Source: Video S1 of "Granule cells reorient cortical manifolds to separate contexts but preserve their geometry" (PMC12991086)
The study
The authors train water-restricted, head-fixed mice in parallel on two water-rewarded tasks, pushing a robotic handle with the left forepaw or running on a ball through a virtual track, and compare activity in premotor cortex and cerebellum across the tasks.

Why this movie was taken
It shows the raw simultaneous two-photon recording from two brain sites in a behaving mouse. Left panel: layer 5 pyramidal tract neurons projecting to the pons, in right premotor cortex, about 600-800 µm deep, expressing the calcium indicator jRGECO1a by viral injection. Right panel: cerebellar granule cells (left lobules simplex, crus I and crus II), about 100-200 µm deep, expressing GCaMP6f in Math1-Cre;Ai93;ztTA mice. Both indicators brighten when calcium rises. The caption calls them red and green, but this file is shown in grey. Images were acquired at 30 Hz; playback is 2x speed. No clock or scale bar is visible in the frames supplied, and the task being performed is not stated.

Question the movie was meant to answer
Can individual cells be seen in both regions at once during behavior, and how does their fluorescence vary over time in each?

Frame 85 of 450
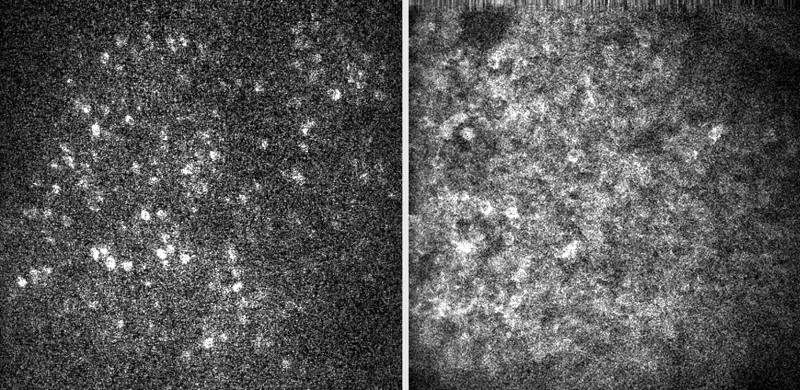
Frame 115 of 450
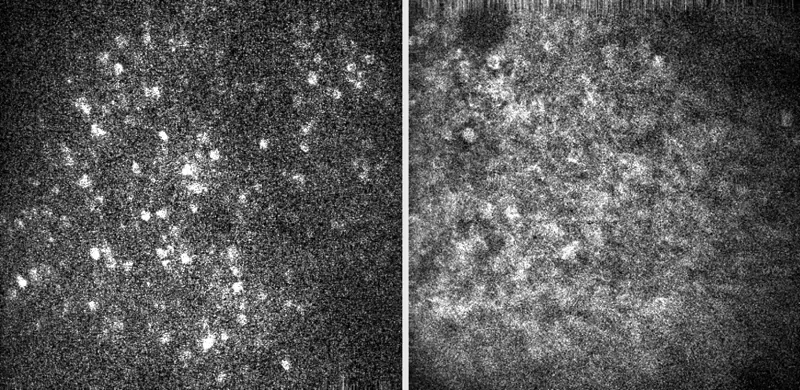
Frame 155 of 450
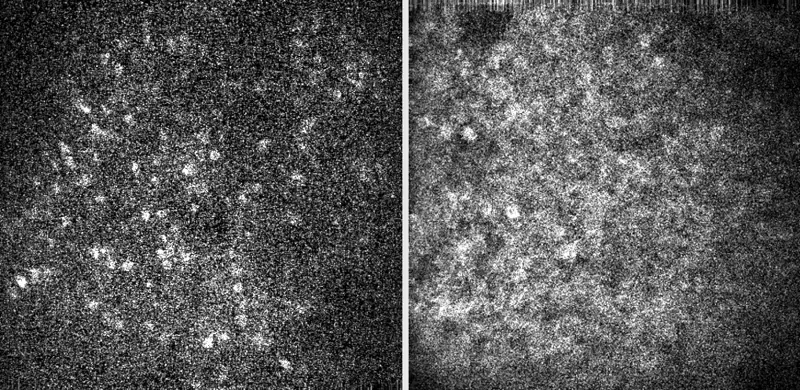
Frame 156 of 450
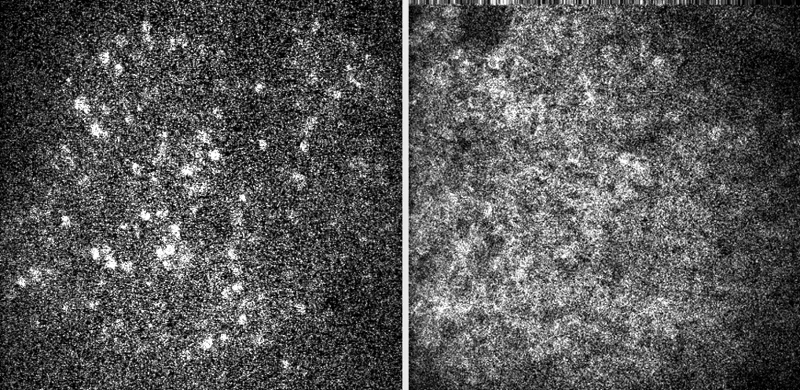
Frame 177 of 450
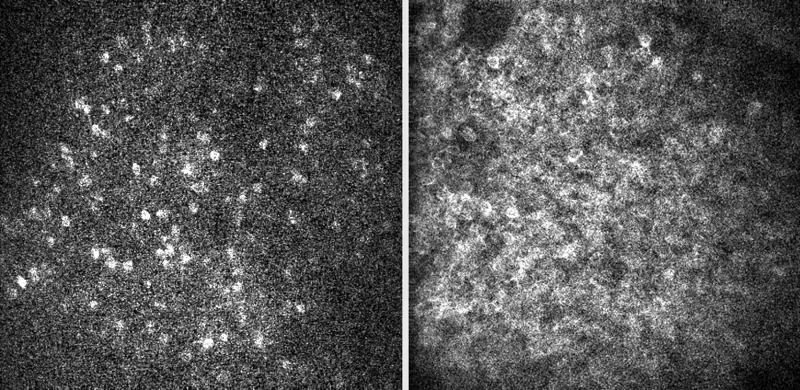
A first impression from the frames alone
Granule sheet dims as the cortical group rises, in three of five events. Seen: the sheet falls about 4-6% after the onsets at 111, 202 and 384, slightly after 20 and not after 293. More granule sites dim than rise, while the cortical group moves the other way. Opposite signs are notable because these cortical cells project to the pons, whose mossy fibres excite granule cells. Established: granule activity that builds until reward and ends with it has been reported, and running raises granule activity. Inference: a large shared input, or tonic movement drive, may end at the event and outweigh any extra cortical drive; Golgi cell inhibition is another possibility. Brief focus loss at 384 is a confound for that event.

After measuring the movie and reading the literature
Granule layer dimming at events follows brain movement
In three of five event-centred clips from one mouse the granule cell layer of the cerebellum dims by 4-6%, but these are the same three clips in which the brain was shifted sideways beforehand, so the movie cannot separate a fall in activity from movement, and granule activity that builds up and stops at reward is already known.

What cannot be tested comes first. The movie has no calcium-independent green signal, no measured axial shift and no behavioural record, so it cannot decide whether the granule layer became less active or merely moved. The control that could be run, comparison with brain displacement, went against a purely neural reading.

The first reader's observation stands. In 3 of 5 events the granule sheet dims: -6.0, -4.3 and -5.0%; the other two show -1.3 and -0.7%. The drop remains in well-focused frames. The paired claim is weaker: the cortical median clearly rises in 3 of 5 events, and only 2 of them also have clear granule dimming.

The movie is a montage. All 5 cuts show collapsed noise correlation (0.08-0.11; no other adjacent pair below 0.77), and each 'onset' sits at the centre of a 91-frame window. The paper aligns its analyses to reward, so the centre is probably reward. This is inferred.

The three dimming clips are exactly the three in which the brain was displaced beforehand and then returned. Displacement correlates with sheet brightness at 0.77 and predicts half or more of each drop. Of 293 sites, 51% dim and 6% rise at event 110, but 19% and 20% after subtracting local background. The net dimming is therefore spatially broad; shared activity, out-of-focus light and movement all remain possible.

Displacement is probably not everything. In 2 of 2 excursions without an event, site means barely changed on recovery (-0.1, +0.6%). Yet the central sheet, the measure behind the finding, fell 2.0 and 1.5%. Site maps at 110 do not resemble these excursions; those at 201 and 383 partly do. After motion regression the event drop is no longer distinctive, though that may remove real movement-driven activity.

Granule and cortical panel means run opposite in 3 of 4 complete clips and not in the fourth. Granule dimming does not trail the cortical rise, which argues against cortex-driven inhibition. No mechanism, Golgi inhibition included, was tested.

The neural part, if real, is ordinary. Granule anticipation that ends at reward is in PMC11343686 and PMC12889654. The source paper's Extended Data Fig 5f,g plots a granule component falling after reward in VR while the cortical one rises. All 11 figure files were opened; none plots the raw sheet or event-aligned motion. What is left as new is only the single-trial whole-sheet form, in 3 of 5 clips, confounded by movement.

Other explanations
(1) Mostly movement artefact (lateral plus axial shift, moving vignette), about 35%. For: displaced in 3 of 3 dimming clips and not in the other 2; left edge brightens and right edge dims in those three; about half or more of each drop is predicted from motion; vessel region dims 6-8% at 110 and 383; sheet falls 1.5-2.0% after 2 of 2 event-free excursions. Against: those falls are under half of the event drops, and site means did not fall. Vessel dimming could be out-of-focus neuropil.
(2) Golgi inhibition driven by cortex, or loss of a shared input outweighing cortical drive, about 5%. Untested: no Golgi or mossy-fibre data. For: panel means run opposite in 3 of 4 complete clips, also after regressing motion within clip (-0.39, -0.32, +0.23, -0.52). Against: granule fall does not trail the cortical rise (steepest fall 0, 0, -3 against rise +4, +1, +1); no dimming at 292, where the cortical median rise was largest; positive in the fourth clip.
(3) Bleaching or display gain, under 3%: changes are reversible and differ between panels.
(4) Stray screen light, about 2%: no drop at 292, gradual course, left edge brightens.

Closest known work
Nearest: PMC11343686 (opened). Same: delayed water reward, many granule cells ramp until reward and anticipation ends after it (decay 0.19 s), prolonged on omission. Differs: selected cells and trial averages; no layer 5 imaging in the passages read. Source paper PMC12991086 (opened): Extended Data Fig 5f,g as above; differs in being trial-averaged PC scores of extracted cells. PMC12889654 (opened): 22% of granule cells ramp and 12% are suppressed before dopamine reward, and ramps end at delivery. PMC3411825 (abstract in a check, passages): locomotion goes with widespread increases in cerebellar activity; differs in lobule IV/V and no reward task. PMC6500577 and PMC5532014 were not available and are not used. Left as new: only the single-trial, whole-sheet form in 3 of 5 clips, which is not separated from brain movement.

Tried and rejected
Focus loss as sole cause: rejected, since mean brightness is little changed at sharpness dips 188, 226 and 259 and focus-matched frames keep the drop; but brightness does correlate with sharpness (-0.44). Residual in-plane misregistration: at most 0.1 px. Top-border streak height: too coarse as a motion proxy. Vignette-shift fit: R2 0.05-0.33. Vessel as calcium-independent reference: contaminated. Local-background subtraction removes the net dimming, but also removes shared activity. Offset scan: mean drop largest at offset 0 (-3.75%), but after motion regression -1.3%, close to offset +3. Peak-by-peak displacement scan: of 8 usable peaks, sheet change after the peak was -4.35% at 108, -2.2% at 92, and between -1.8 and +1.2% at the other six, so displacement alone does not set the size. My first draft said excursions changed brightness by under 0.5%; that held for site means in one window choice and not for the sheet, and is corrected here.

